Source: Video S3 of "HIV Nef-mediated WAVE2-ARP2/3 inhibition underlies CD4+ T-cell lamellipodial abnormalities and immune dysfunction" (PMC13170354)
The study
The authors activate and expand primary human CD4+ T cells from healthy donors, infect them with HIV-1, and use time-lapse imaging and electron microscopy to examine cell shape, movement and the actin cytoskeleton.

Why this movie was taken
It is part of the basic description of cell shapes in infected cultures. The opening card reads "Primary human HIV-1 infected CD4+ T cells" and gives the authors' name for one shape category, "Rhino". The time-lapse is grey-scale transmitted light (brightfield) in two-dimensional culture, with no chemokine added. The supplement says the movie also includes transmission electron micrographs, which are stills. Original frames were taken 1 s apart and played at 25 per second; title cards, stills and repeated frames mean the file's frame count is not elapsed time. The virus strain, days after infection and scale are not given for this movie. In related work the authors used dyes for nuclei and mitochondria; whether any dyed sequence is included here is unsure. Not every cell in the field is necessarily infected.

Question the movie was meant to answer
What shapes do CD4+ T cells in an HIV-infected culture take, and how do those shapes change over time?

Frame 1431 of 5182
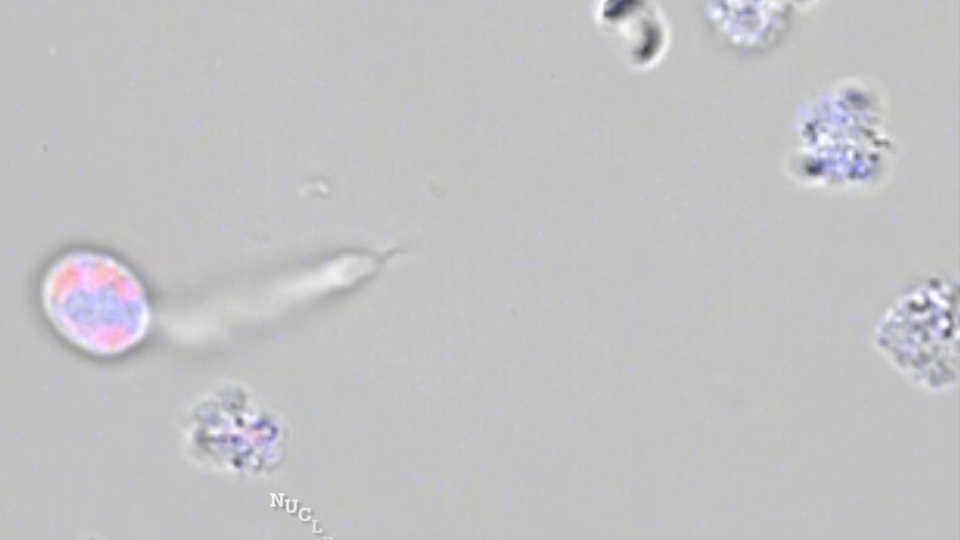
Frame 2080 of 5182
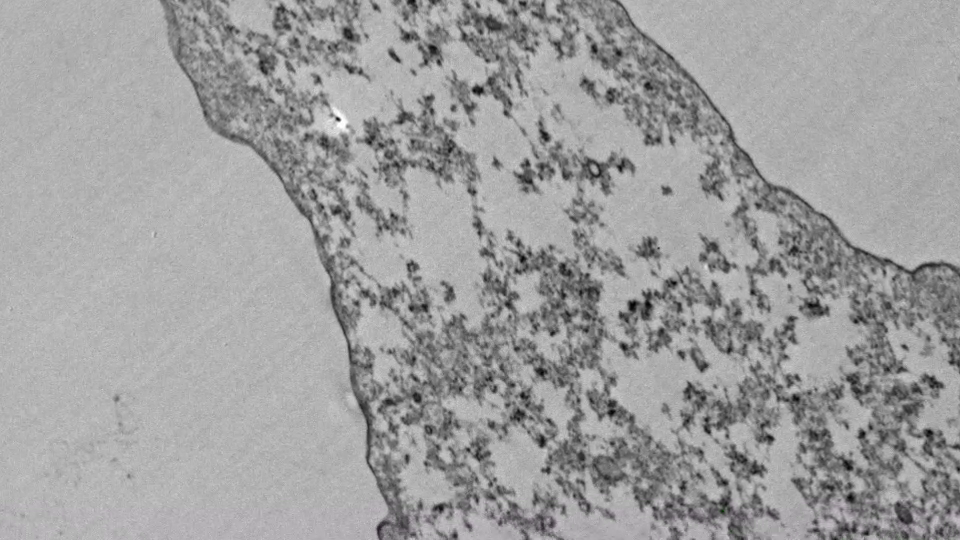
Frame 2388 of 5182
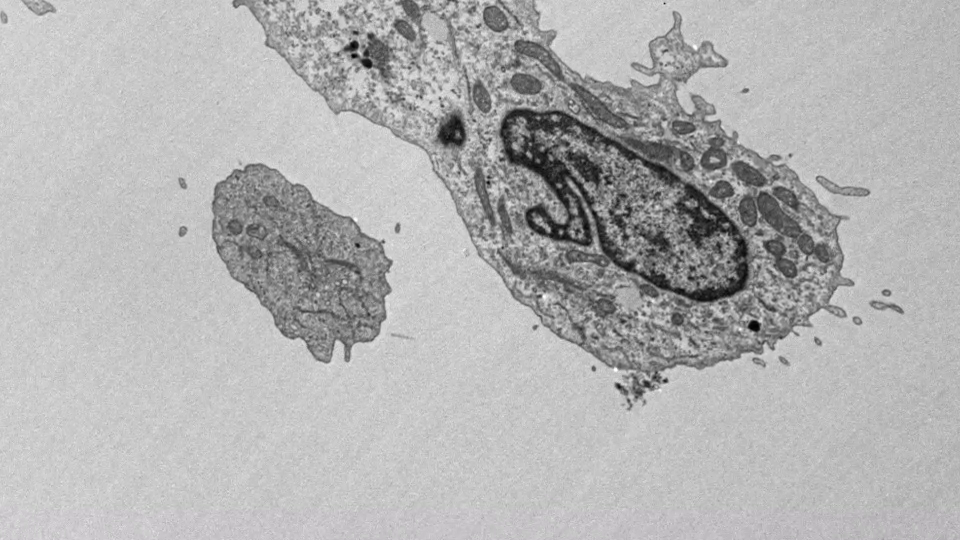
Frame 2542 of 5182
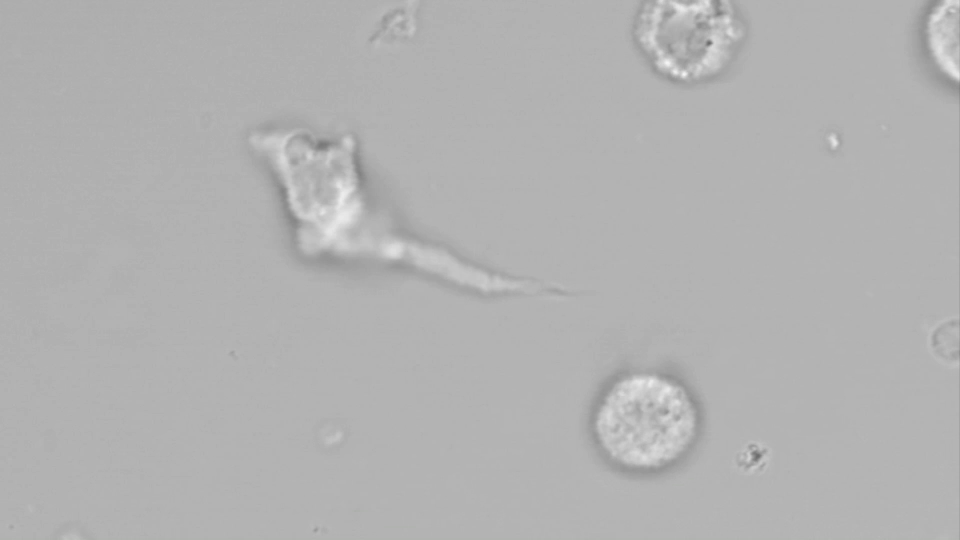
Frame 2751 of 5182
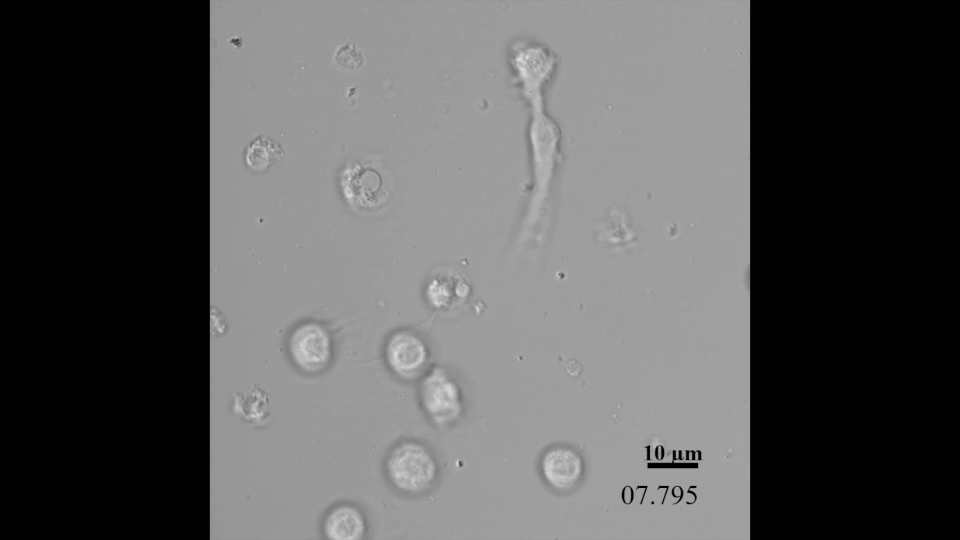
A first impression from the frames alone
The horn is a nearly empty, cortex-bounded tube and does not look like a classic actin-packed lamellipodium. Seen: the process holds clumped granules separated by large clear gaps, with few organelles and a finer layer under the membrane. Cytoplasm around the nucleus and in the adjacent profile of the same section is clearly denser. Established: a lamellipodium is usually a thin sheet filled with branched actin. Inference: although the card calls the horn a lamellipodial extension, its interior better fits a fluid-inflated, lobopodium- or bleb-like protrusion. HIV could favour this by weakening the internal actin mesh while sparing the cortex. Fixation could enlarge the gaps, and this is one cell in one section.

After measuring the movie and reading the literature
Horn interior looks sparse, but so do others
In the one electron-microscope picture of a horned T cell from an HIV-infected culture the horn's interior is patchy and pale, but one hornless blebbing cell in the same paper is equally patchy and one polarised bleb is not, so the picture cannot show that horns are fluid-inflated.

The decisive tests, rapid freezing, an actin label, a volume dye and a myosin block on horns, are not in the material and could not be run. The test that could be run, whether gaps are specific to horns or blebs, came out against the first reader's inference.

The observation itself holds in 1 of 1 horned cell seen by electron microscopy, in one section. Density falls from 0.49-0.62 of heterochromatin in body cytoplasm to about 0.24 in the horn, and 35-39% of horn area is at the level of empty resin, against 5-11% in the body and 18% in the neighbouring profile. A denser submembrane layer was measured on one side, weakly on the other. The contrast survives local background fitting, so it is not just display. 'Nearly empty' is too strong: about 60% of the horn is stained, vesicles occur, and mitochondria and granules sit at its base among similar gaps.

If such gaps marked a pressure-driven protrusion, the polarised bleb should have them; the one measured has none (0.00). If they marked horns, a hornless cell should lack them; the one rounded blebbing cell measured has them as strongly (0.40-0.47). The authors say that cell type can precede apoptosis. Uninfected fronts look even, but their noisy stills still score 0.07-0.20 clear, so that comparison is softer. Conventional processing of scraped, pelleted cells could clump dilute or stressed cytoplasm. That cause is inferred. Against it, body and horn shared the same processing, so some real difference between them exists.

What survives is modest: in this cell the horn is organelle-poor and paler than the body, not visibly packed. Live dyes agree in part: 1-16% of red signal lies in horn boxes in five frames, with a red spot in three. Brightfield texture agreed in one of two usable frames. One live horn shows a bump and transverse line at its base, which could be the nuclear edge. 'Fluid-inflated' and 'HIV weakens the inner mesh but spares the cortex' are untested, and this cell's infection is not shown.

The paper prints the micrograph as Fig 1C and calls it organelle-void; the text read does not discuss density. Nearest other work: Arp3-depleted T cells swap lamellipodia for initially actin-free blebs (PMC7028084), and Arp2/3-inhibited epithelial cells form pseudopods with myosin II blocked (PMC4072770). One cell and a counterexample in each direction earn a low score.

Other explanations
1. Pressure-driven, lobopodium- or bleb-like horn with dilute cytoplasm (about 20%). For: lower density than the body; submembrane layer on one side; bump and transverse line at the horn base in 1 live cell, sampled every 9 frames (frames 3088-3142). Against: the 1 polarised bleb is not gapped; live horns are long, tapered and persist over sampled frames; Arp2/3-inhibited MCF10A pseudopods formed with myosin II blocked (PMC4072770). Myosin test on horns: not available.
2. Dying or leaky cell caught in section (about 20%; may combine with the best explanation). For: resemblance to the rounded blebbing cell. Against: mitochondria have clear cristae, the membrane looks continuous and the rear is dense.
3. Extracted glycogen leaving pale lakes (about 5%). Established chemistry not looked up; no glycogen stain.
4. HIV thins the inner actin mesh and spares the cortex: untested. No actin-labelled horn was seen, routine TEM does not reliably preserve branched actin, and the horned TEM cell has no marker showing it is infected. The S4 bleb cell, also from an infected culture, lacks the gaps.
5. Display or background artefact: rejected as sole cause, because the contrast survives local background fitting.

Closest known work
Nearest opened: PMC13170354 (source): same micrograph, organelle-void horn. What is left as new is only the measured density contrast in 1 cell and the comparison showing the texture is not specific to horns.
PMC7028084 (opened, passages): Arp3-knockdown CTLs lose lamellipodia and make leading-edge blebs initially without actin, with lower cortical tension. Same: Arp2/3 loss replaces a lamellipodium. Differs: transient round blebs of about 3 um, no HIV, no horn.
PMC4072770 (opened, passages): Arp2/3 inhibition gives amoeboid-like pseudopods and blebs and weak membrane-cortex coupling; pseudopods form with myosin II inhibited. Differs: epithelial cells, no HIV.
PMC4594015 (opened, one passage): HIV/Nef effects on migration; nothing on horn interior there.
PMC7407199 and PMC3989058 (not opened, search summaries only): single-protrusion NCKAP1-null fibroblasts; bleb review.

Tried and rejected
Gap texture as a marker of bleb identity: came out against (1 polarised bleb 0.00; 1 hornless rounded cell 0.40-0.47). Gap texture as a marker of infection: not supported, the S4 cell lacks it.
Against my own reading: the uninfected controls are not at zero (clear fraction 0.11 and 0.20 in one front, 0.07 in another), and noise in those stills (background SD 7-8) makes the clear threshold lenient; relative density of those fronts (0.63, 0.45, 0.41) overlaps the horn cell's border (0.36) more than its horn (0.24). The polarised bleb has no heterochromatin reference, so only its evenness, not its density, is compared. Magnifications were matched only approximately.
First-pass flat-background densities included an ROI on resin ('neigh3'), discarded and redone. Frame 421 measurement failed (background SD 25). Live brightfield texture was inconsistent. Searches found no horn ultrastructure or lymphocyte fixation-gap paper.

